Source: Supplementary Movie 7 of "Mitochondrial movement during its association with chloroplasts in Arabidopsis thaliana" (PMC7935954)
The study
The authors use time-lapse confocal microscopy of Arabidopsis thaliana leaf mesophyll cells and protoplasts to track individual mitochondria, measuring their speed, changes of direction and distance travelled, and test with drugs what the cytoskeleton contributes.

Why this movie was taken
It is a close-up from the drug experiments, in a cell treated with 50 µM cytochalasin B, which disrupts filamentous actin (in the methods, protoplasts are incubated for 1 h before observation). The plant is transgenic for MTS-Citrine, a yellow fluorescent protein targeted to mitochondria, shown in green. Magenta is chlorophyll autofluorescence, which marks chloroplasts. Single panel. The coloured numbers, circles and lines are tracking overlays drawn by software (MTrackJ), not structures in the cell; a line is the path a tracked mitochondrion has taken. The clock at top right is in seconds: frames are 0.25 s apart, running from 0.00 to 29.50 s. Scale bar 1 µm.

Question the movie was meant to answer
With filamentous actin disrupted, what do mitochondria at or near a chloroplast do over about 30 s, and where are they relative to the chloroplast?

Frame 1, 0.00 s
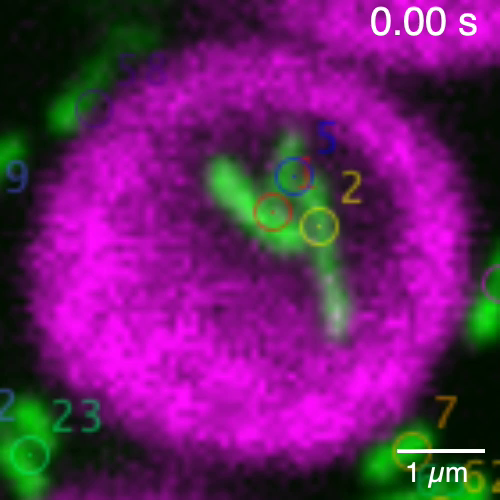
A chloroplast about 5 µm across lies in the thin cytoplasm of an Arabidopsis mesophyll protoplast, with mitochondria around its rim and across its face. Chlorophyll autofluorescence reports its thylakoids, and MTS-Citrine, imported into mitochondria, marks those organelles. In plant cells generally, myosin motors carry mitochondria along actin filaments, with pauses and turns. Stops beside chloroplasts put the two organelles within easy reach for exchanging photorespiratory metabolites such as glycine and serine, as well as carbon dioxide and reducing equivalents. Cytochalasin B disrupts those filaments, so the experiment asks what motion remains, whether diffusion, residual flow or tethered jiggling, and whether mitochondria stay with the chloroplast without actin.

At the start, at least three tracked mitochondria form a touching or overlapping group over the chloroplast's face, some of them elongated; whether any are fused cannot be told here. They lie where chlorophyll signal is weak, which could mean a hollow in the chloroplast surface, a thylakoid-poor region, or an optical section grazing a curved face. One section cannot show whether they sit in a pocket or simply above or below the chloroplast. Other mitochondria lie close to its edge. Proximity alone does not prove attachment, and a single frame says nothing yet about movement.

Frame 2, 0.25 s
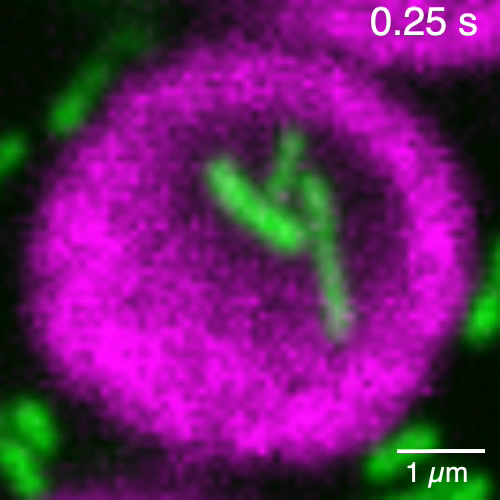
The mitochondria over the chloroplast essentially stay put during this quarter second, and so do those around its rim. None makes a directed run: a mitochondrion carried at 1 µm/s or more, within the range reported for actin–myosin transport in plant cells, would have moved at least 0.25 µm, and no such displacement is evident. That fits the loss of actin tracks, but intact cells also have pauses longer than this, so one interval cannot credit the drug.

With the tracking marks absent, the group resolves more clearly into a thick rod about 1.4 µm long, a short thin one, and a slender one nearly 2 µm long. Their ends meet or cross without a demonstrable join, so close packing or overlap in depth remains as likely as fusion. Chlorophyll signal mixes with MTS-Citrine at the slender mitochondrion's far end, probably because that end and thylakoids share the optical section's depth.

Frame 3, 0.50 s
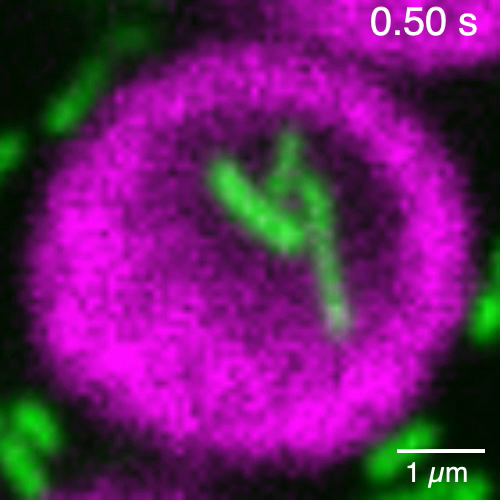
The mitochondria hold their places for another quarter second, with no directed run either over the chloroplast or around its rim. The thick rod, the short mitochondrion and the slender one keep their arrangement over the chlorophyll-poor area. Displacements are only about 0.01–0.04 µm, including that of the elongated mitochondrion beside the upper rim. The study's chemically fixed cell shows apparent steps of about 0.03 µm, so steps this small need no biological movement at all; any thermal jostling in the crowded cytoplasm is hidden within that noise.

The short mitochondrion and the upper end of the slender one now look more nearly continuous, but a slight change in tilt or depth would do this without fusion. The group's stability fits lost actin-based transport, yet half a second is still within an ordinary pause. Nor does it show tethering: an untethered mitochondrion in viscous cytoplasm would also move little in this time.

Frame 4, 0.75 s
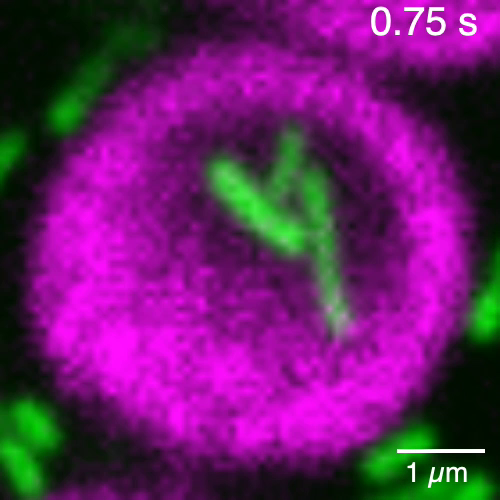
The mitochondria still make no directed run, and the group over the chloroplast's face keeps its layout for a third successive interval. The slender mitochondrion's upper end now looks straighter and stands apart from the short one, so the near-continuity at 0.50 s was probably brief overlap or blur rather than a fusion. Its far end stays in place where MTS-Citrine and chlorophyll signals mix, so any movement is a slight flexing or tilt of one end, of about 0.1 µm, which thermal agitation could produce without a motor.

The elongated mitochondrion beside the upper rim keeps its bright lower end while the rest looks dimmer, perhaps because it tilts slightly out of the optical section. The chloroplast itself holds its outline and chlorophyll-poor area; the changing speckle in its chlorophyll signal is detector noise, not thylakoid rearrangement. At 0.75 s, a pause, lost actin transport and tethering all remain possible.

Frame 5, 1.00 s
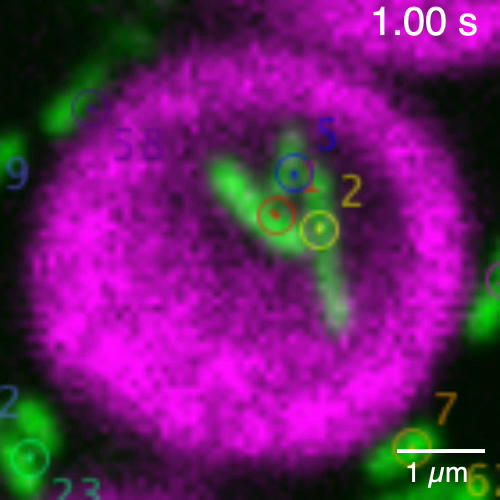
After one second, the mitochondria over the chloroplast have stayed almost where they began. The tracked paths of the thick rod, short mitochondrion and slender one are still compact dots, and the organelles themselves have shifted by less than 0.1 µm, whereas sustained transport at 1 µm/s would have carried them about 1 µm. That rules out fast actin–myosin runs in this second. It does not rule out a slow drift of 0.1 µm/s or less, and a pause in an untreated cell can last this long.

The slender mitochondrion's far end stays where MTS-Citrine and chlorophyll signals mix, with no clear advance or retreat. The elongated mitochondrion beside the upper rim shifts by less than 0.1 µm and remains close to the chloroplast. Slow diffusion in crowded cytoplasm could account for this as readily as a tether; a tether would be better supported if movement stayed confined over many more seconds.

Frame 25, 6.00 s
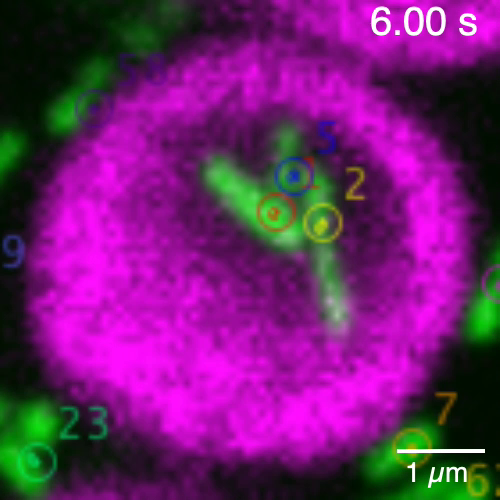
The mitochondria over the chloroplast remain confined there after five more seconds, time enough for transport at 1 µm/s to carry them right across its face. The thick rod, the short mitochondrion and the slender one keep their crossed arrangement, each with a compact track and a net shift of only about 0.1 µm. The slender mitochondrion's far end wanders by only about 0.03 µm, no more than mitochondria appear to move in the study's fixed cell, so most of the early small steps were measurement jitter rather than diffusion. The rod has lost the slight curve it began with and lies straighter. A tether to the chloroplast envelope could hold the group, but so could crowding in thin cytoplasm.

Residual motion is not entirely absent: mitochondria clustered beside the lower-left rim change tilt or overlap slightly, and the point tracked on mitochondrion 23 moves about 0.1 µm. This fits passive rearrangement without working actin tracks, but a long pause beside the chloroplast would look the same.

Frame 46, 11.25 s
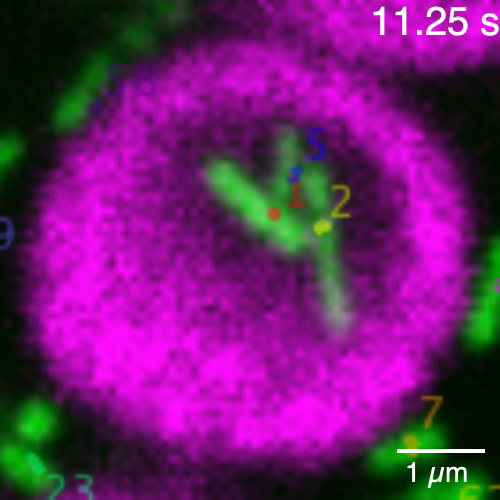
The mitochondria over the chloroplast are still held in place after 11 s, almost twice as long as at the last note, so their displacement is not growing as free diffusion would predict. Tracks 1, 2 and 5 remain dots within about 0.1–0.15 µm, and the thick rod and the slender mitochondrion's far end have barely moved. The short mitochondrion and the slender one's upper end still stand apart as two arms, another sign that their merging is overlap or blur rather than fusion.

Some mitochondria around the rim rearrange a little. Mitochondrion 23 turns to lie more obliquely and shifts about 0.1 µm; its path is longer, about 0.25 µm, because the tracked point also moved along the organelle. Its neighbour has rounded up, probably by tilting end-on to the section, and stands more clearly apart from it. The mitochondrion beside the right rim shows more of its length from about 10.75 s, probably by tilting into the section, while its lower end stays where it was to within 0.1 µm. None leaves the chloroplast in a directed run.

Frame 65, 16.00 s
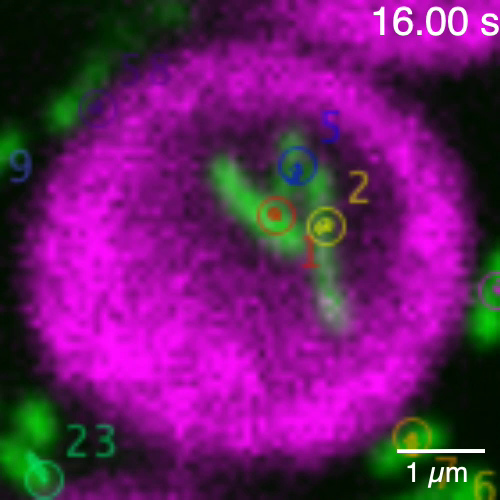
The thick rod flexes in place while the group over the chloroplast stays confined. From about 13 to 14.75 s the rod bows gently, its middle bulging about 0.05 µm toward the chloroplast's centre, and by 16 s it is nearly straight again, having gone nowhere. Such reversible bending needs no motor: thermal forces or a neighbour's push on a flexible organelle could do it, though a change of tilt would look similar. Tracks 1, 2 and 5 stay within about 0.1–0.2 µm, and the crossed arrangement is intact after 16 s.

Around the rim, mitochondrion 23's path now spans about 0.3–0.4 µm, but the organelle itself has added almost nothing to its earlier shift of about 0.1 µm. Even the path is roughly 0.02 µm/s averaged over the movie, some fifty times slower than a 1 µm/s run. Mitochondrion 7 and the one beside the upper rim are as closely confined as those over the face. Confinement at both sites fits lost actin-based transport, with tethering or crowding possibly holding them near the chloroplast.

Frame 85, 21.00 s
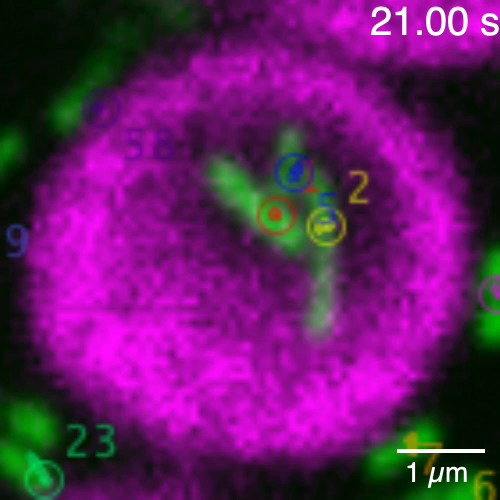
The slender mitochondrion pivots while staying over the chloroplast: from about 17 s its far end swings toward the chloroplast's centre at roughly 0.06 µm/s, reaching about 0.25 µm by 20.00 s, and it holds most of that through 21.00 s. This is well beyond the jitter of about 0.03 µm seen before. Its other end moves about 0.06 µm the opposite way, while its middle, at track 2, remains within the same 0.1–0.2 µm patch. The organelle is therefore turning about a held region, not travelling. Thermal bending or small cytoplasmic movements could do this without actin–myosin. The mobile far end makes a rigid anchor along its whole length less likely; a local contact near the middle, or crowding where the mitochondria cross, fits better, though neither contact is demonstrated.

The thick rod remains in place, and track 5 changes by only about 0.1 µm. Mitochondrion 23 adds almost no distance. Mitochondrion 7's path is no longer being extended, but the organelle is still beside the rim. Local flexibility thus persists, while long-range movement remains absent after 21 s.

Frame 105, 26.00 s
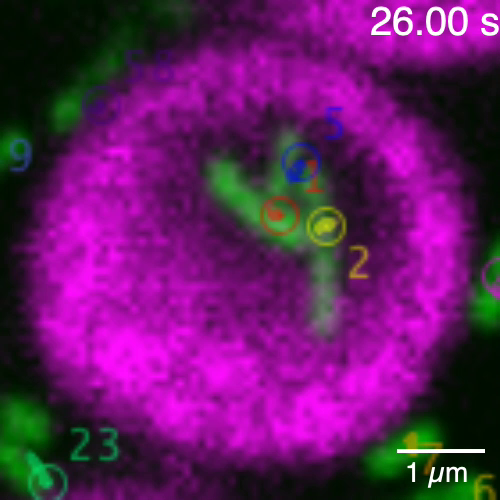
The thick rod-shaped mitochondrion bends in place more strongly than before, then relaxes. From about 23.75 to 25.5 s it is a shallow arc, its middle bulging toward the chloroplast's centre by about 0.04 µm more than at 21.00 s, and by 26.00 s it has largely straightened. A bend that lasts nearly two seconds and reverses shows that the rod is flexible. Thermal forces or pressure from its neighbours could bend it without actin–myosin, although a change in tilt may contribute. Its apparent contact with the slender mitochondrion does not show fusion.

None of these shape changes becomes travel: tracks 1, 2 and 5 shift by only about 0–0.15 µm in 5 s, and the slender mitochondrion's far end eases back only about 0.05 µm from its new position. The mitochondrion beside the right rim, steady until about 22 s, slides or tilts by about 0.2 µm along the rim, while mitochondrion 23 stays where it was. Mitochondria thus remain deformable but close to the chloroplast after 26 s, which fits lost long-range transport, with tethering and crowding still unresolved.

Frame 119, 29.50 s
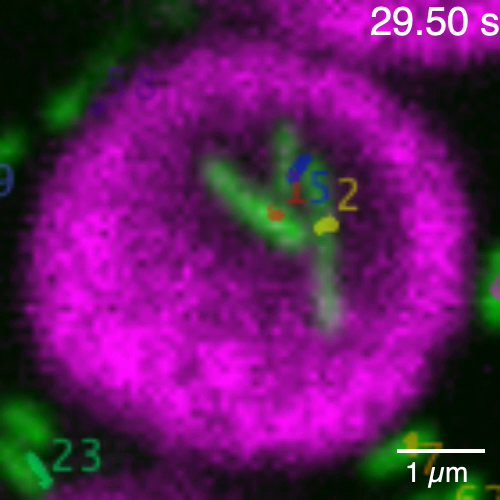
The mitochondria keep wiggling without leaving. The thick rod curves slightly once more around 26.5–28 s and is nearly straight by 28.50 s and through 29.50 s, as expected of a flexible organelle jostled by thermal forces or its neighbours, though changes in tilt would look similar. The slender mitochondrion's far end drifts back by a further 0.05 µm or so, undoing about half of its earlier swing, while its middle holds. The mitochondrion beside the right rim has shifted about 0.25 µm along it since about 22 s, some 0.04 µm/s.

After 29.5 s, all three central mitochondria remain over the chlorophyll-poor area. Tracks 1, 2 and 5 span at most about 0.3 µm, and mitochondrion 23's path beside the rim is still under 0.5 µm. With F-actin disrupted, these mitochondria flex and pivot but do not travel, so continued actin-based transport is probably not needed to keep them by the chloroplast. In the study's untreated protoplast (Supplementary Movie 2), mitochondria between chloroplasts run several micrometres in the same time, yet those over one chloroplast's face mostly stay there too. Lost runs therefore fit the drug, but staying over the face does not need it. Tethering, crowding and a surface pocket all remain possible.

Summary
In plant cells, myosin carries mitochondria along actin filaments, and pauses beside chloroplasts allow metabolite exchange. Here, with F-actin disrupted by cytochalasin B, MTS-Citrine-marked mitochondria around one chloroplast barely travel. Through the first second, the three over its face, a thick rod, a short one and a slender one, step only about 0.03 µm per frame, no more than mitochondria appear to in the study's fixed cell. By 6 s and 11.25 s displacement has hardly grown, which fits confinement better than free diffusion. Real motion then appears as shape change: the rod bows at about 13–14.75 s and more strongly at 23.75–25.5 s, straightening each time, and the slender mitochondrion's far end swings about 0.25 µm between 17 and 20 s while its middle holds, then returns about halfway. Thermal forces and neighbours could drive both. Mitochondrion 23 shifts about 0.1 µm early on, although its path reaches almost 0.5 µm. The right-rim mitochondrion keeps its lower end in place until about 22 s, then shifts or tilts about 0.25 µm along the rim. At 29.5 s all three central mitochondria remain in place.

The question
With F-actin disrupted, mitochondria at this chloroplast stay beside it for 29.5 s, wobbling, bending and pivoting without directed runs. Three lie over a chlorophyll-poor part of its face, and others lie along or near its rim. The frames at 0.75, 6.00, 21.00 and 29.50 s show this: tracks 1, 2 and 5 span at most about 0.3 µm. The movie answers clearly what these mitochondria do and where they lie in projection. It answers only partly where they are in depth, because one optical section cannot separate a surface pocket from overlap. It has no untreated comparison of its own, but the study's untreated protoplast (Supplementary Movie 2) supplies one: mitochondria between chloroplasts run several micrometres in 30 s, while those over one chloroplast's face mostly stay. Lost runs fit the drug, as when cytochalasin D turned linear mitochondrial movement into wiggling or arrest in Arabidopsis root hairs (PMC2694364). Staying over the face is not by itself a drug effect, and tethering is not shown.

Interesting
First, the slender mitochondrion pivots about a steady middle (track 2; 16.00 versus 20.00 s), its two ends moving opposite ways. A local contact with the envelope could hold that region, but so could crowding where the mitochondria cross. The pivot is fairly certain, the contact a guess. Optical tweezers pulling on the organelle, or electron tomography of the contact, could test it.

Second, the central group lies within the chlorophyll-poor area throughout. This could be a chloroplast hollow that shelters mitochondria, or simply a section grazing a curved face. Confidence in a pocket is low. A fast z-stack with an envelope marker, or serial electron microscopy, would decide.

Third, the right-rim mitochondrion shifts late, at roughly 0.04 µm/s, while the chloroplast's edge stays put to within 0.1 µm. Residual actin, microtubules, cytoplasmic drift or tilt could explain it. The displacement is fairly certain, its cause unknown. Imaging F-actin and microtubule markers in three dimensions, with and without a microtubule drug, would separate these.

